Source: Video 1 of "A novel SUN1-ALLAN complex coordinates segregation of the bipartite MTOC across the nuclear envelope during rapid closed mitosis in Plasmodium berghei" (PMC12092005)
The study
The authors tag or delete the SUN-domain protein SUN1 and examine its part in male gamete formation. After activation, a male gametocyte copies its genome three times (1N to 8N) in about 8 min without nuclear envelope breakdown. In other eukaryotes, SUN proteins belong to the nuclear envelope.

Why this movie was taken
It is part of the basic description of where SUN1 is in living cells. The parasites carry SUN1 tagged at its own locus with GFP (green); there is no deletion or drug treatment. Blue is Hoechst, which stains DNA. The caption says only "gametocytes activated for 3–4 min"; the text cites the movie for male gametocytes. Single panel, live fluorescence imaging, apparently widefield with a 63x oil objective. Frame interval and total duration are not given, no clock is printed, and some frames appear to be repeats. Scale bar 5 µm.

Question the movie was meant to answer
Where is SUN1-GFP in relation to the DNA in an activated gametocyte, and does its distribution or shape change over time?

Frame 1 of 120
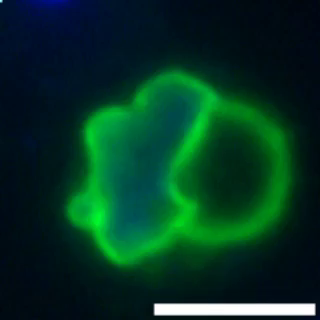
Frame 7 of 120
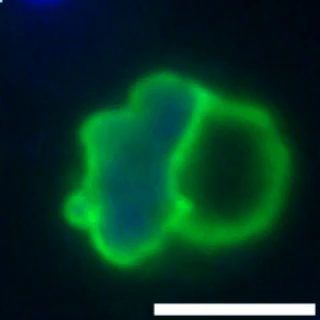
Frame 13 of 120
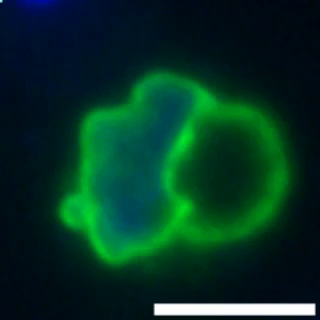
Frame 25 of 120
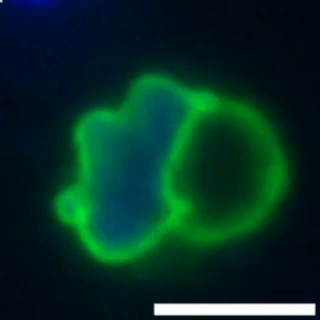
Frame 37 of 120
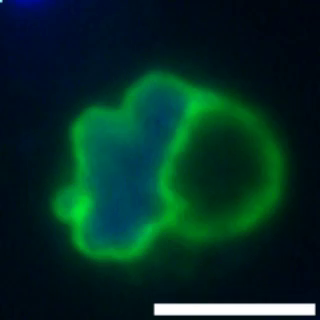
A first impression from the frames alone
The shared wall is about as bright as one nuclear rim, arguing against two complete envelopes pressed together. Seen: apart from passing bright stretches (frames 13-24), the shared wall looks as bright as the free nuclear rim, and the three walls meet in Y-shaped junctions. Inference: a DNA-free nuclear lobe or separate vesicle pressed against the nucleus would put two SUN1-bearing membrane systems side by side, and unresolved they should look roughly twice as bright. One wall's worth of signal suggests a single nuclear envelope there, with the loop branching off at each junction like an ER or outer-envelope sheet. If so, the loop encloses cytoplasm and SUN1 lies in membrane beyond the canonical inner membrane position. The claim rests on visual comparison of compressed images.

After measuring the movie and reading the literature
Nuclear loop shares one wall with the nucleus
In one filmed malaria parasite, the wall between the nucleus and a DNA-free loop is about as bright as one nuclear envelope rather than two, which fits a thin extension of the nucleus curling round cytoplasm, a shape the same paper shows by electron microscopy in another cell.

The tests that would settle this could not be run: electron microscopy of this cell, an ER or nucleoplasm marker, a z-stack, raw data, and a known two-envelope contact as control. What follows concerns one cell in one movie, seen in 20 distinct images.

A malaria gametocyte copies its genome inside an intact nuclear envelope, outlined here by SUN1-GFP. The DNA-filled nucleus lies against a DNA-free ring. If the ring were a separate vesicle or folded-back lobe, the wall between them would hold two envelopes and, with equal SUN1 density, look clearly brighter.

It does not. The shared wall's peak is 1.09 times the free rim (0.98-1.18) and no wider (1.05). Its fitted area is 0.41-0.65 of the two free walls together. Its brightest point reaches 1.07-1.44 times the rim median. Simulated pressed walls gave peak ratios of at least 1.26 and fitted sum ratios of at least 0.74; all 20 images lie below both. The margin is small, and fitted area relative to the rim alone (1.03-1.46) does not discriminate. Brightness counts fluorescence, not membranes: SUN1 thinned at a contact would look the same.

The interpretation is half supported. One envelope there suggests that the loop encloses cytoplasm. It does not require the loop to be ER or outer membrane, or SUN1 to have left its usual place. The upper junction, read as a simple Y, opens into a wedge with its own green outline. Hoechst along that arm, normalised to the nucleus, exceeds the lower arm, the lumen and the outside in none of the first 5 images and 13 of the last 15. Blue rises while green bleaches, so it is not spill-over. The root of that arm appears to be nuclear; the lower arm shows no such excess.

The source paper contains this shape. It describes envelope loops beyond the DNA and cites this movie. Its Fig. 2B shows a thin nuclear strip encircling cytoplasm, in a smaller example, fixed later, in another cell. Its live images, including supplement 4, show further loops without wall counts.

My explanation, at about 60%, is a flattened nuclear arm curling round cytoplasm. Against it, such an arm has two envelope faces, yet the loop wall is dimmer than the rim (0.77), though 1.33 times wider. An ER or outer-membrane sheet (17%) and two SUN1-poor apposed envelopes (13%) remain open. What is left as new is the wall measurement and the Hoechst-positive wedge, both in one cell.

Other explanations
1. ER or outer-membrane sheet enclosing cytoplasm (first reader), about 17%. For: one-wall signal, dim loop, no Hoechst excess along the lower arm. Against: Hoechst-positive wedge at the upper root (13 of last 15 images); wide loop wall; EM loop segmented as nucleus. No ER marker.
2. Two complete envelopes pressed together, about 13%. For: SUN1 may be depleted at a contact; fitted area alone allows it; the simulated margin in peak is small; one EM slice shows nuclear profiles separate in section. Against: peak and fitted sum ratio below all two-wall simulations in 20 of 20 images; no broadening (1.05).
3. Ballooned perinuclear space (shared wall inner membrane, loop outer membrane), about 6%. For: one-wall signal, dim loop. Against: not seen in the three SBF-SEM slices viewed; does not explain the wedge.
4. Measurement or display artefact, about 4%. Gamma, tilt and blur were simulated; display processing of the movie is unknown.

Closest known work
Nearest: PMC12092005 (source, opened). Same loops, and Fig. 2B shows the same topology in another, fixed cell. Left as new: only the wall-brightness measurement and the Hoechst-positive wedge, in one live cell.
PMC10719364 (opened, passages): SBF-SEM and tomography of P. berghei microgametocyte nuclei with inner and outer membranes resolved round coils; the passages read do not describe loops round cytoplasm.
PMC6062611 (opened, passages): nucleoporin signal distant from the DNA stain in gametocytes; no loop or wall count.
PMC12306155 (opened, passages; review): SUN proteins and membranous whorls after depletion in blood stages.
PMC12222016 (opened, passages): cites the SUN1 phenotype only.
PMC8789139 (not opened): expansion microscopy of the bipartite MTOC.

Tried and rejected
Bleb-nucleus contact as a two-wall control: area 1.21x rim (0.94-1.62), but it may be a neck, so invalid; no positive control exists in this movie. Fitted area shared/rim as a test: rejected, overlaps both models. My earlier simulated two-wall floor (peak 1.42) was too high: a flat cell with gamma 0.6 gives 1.26. Two lines along the whole loop wall: not seen. Area of loop wall: depends on baseline. Bleed-through as source of the wedge: rejected. General rise of Hoechst as its source: rejected, since it persists after normalising to the nucleus.

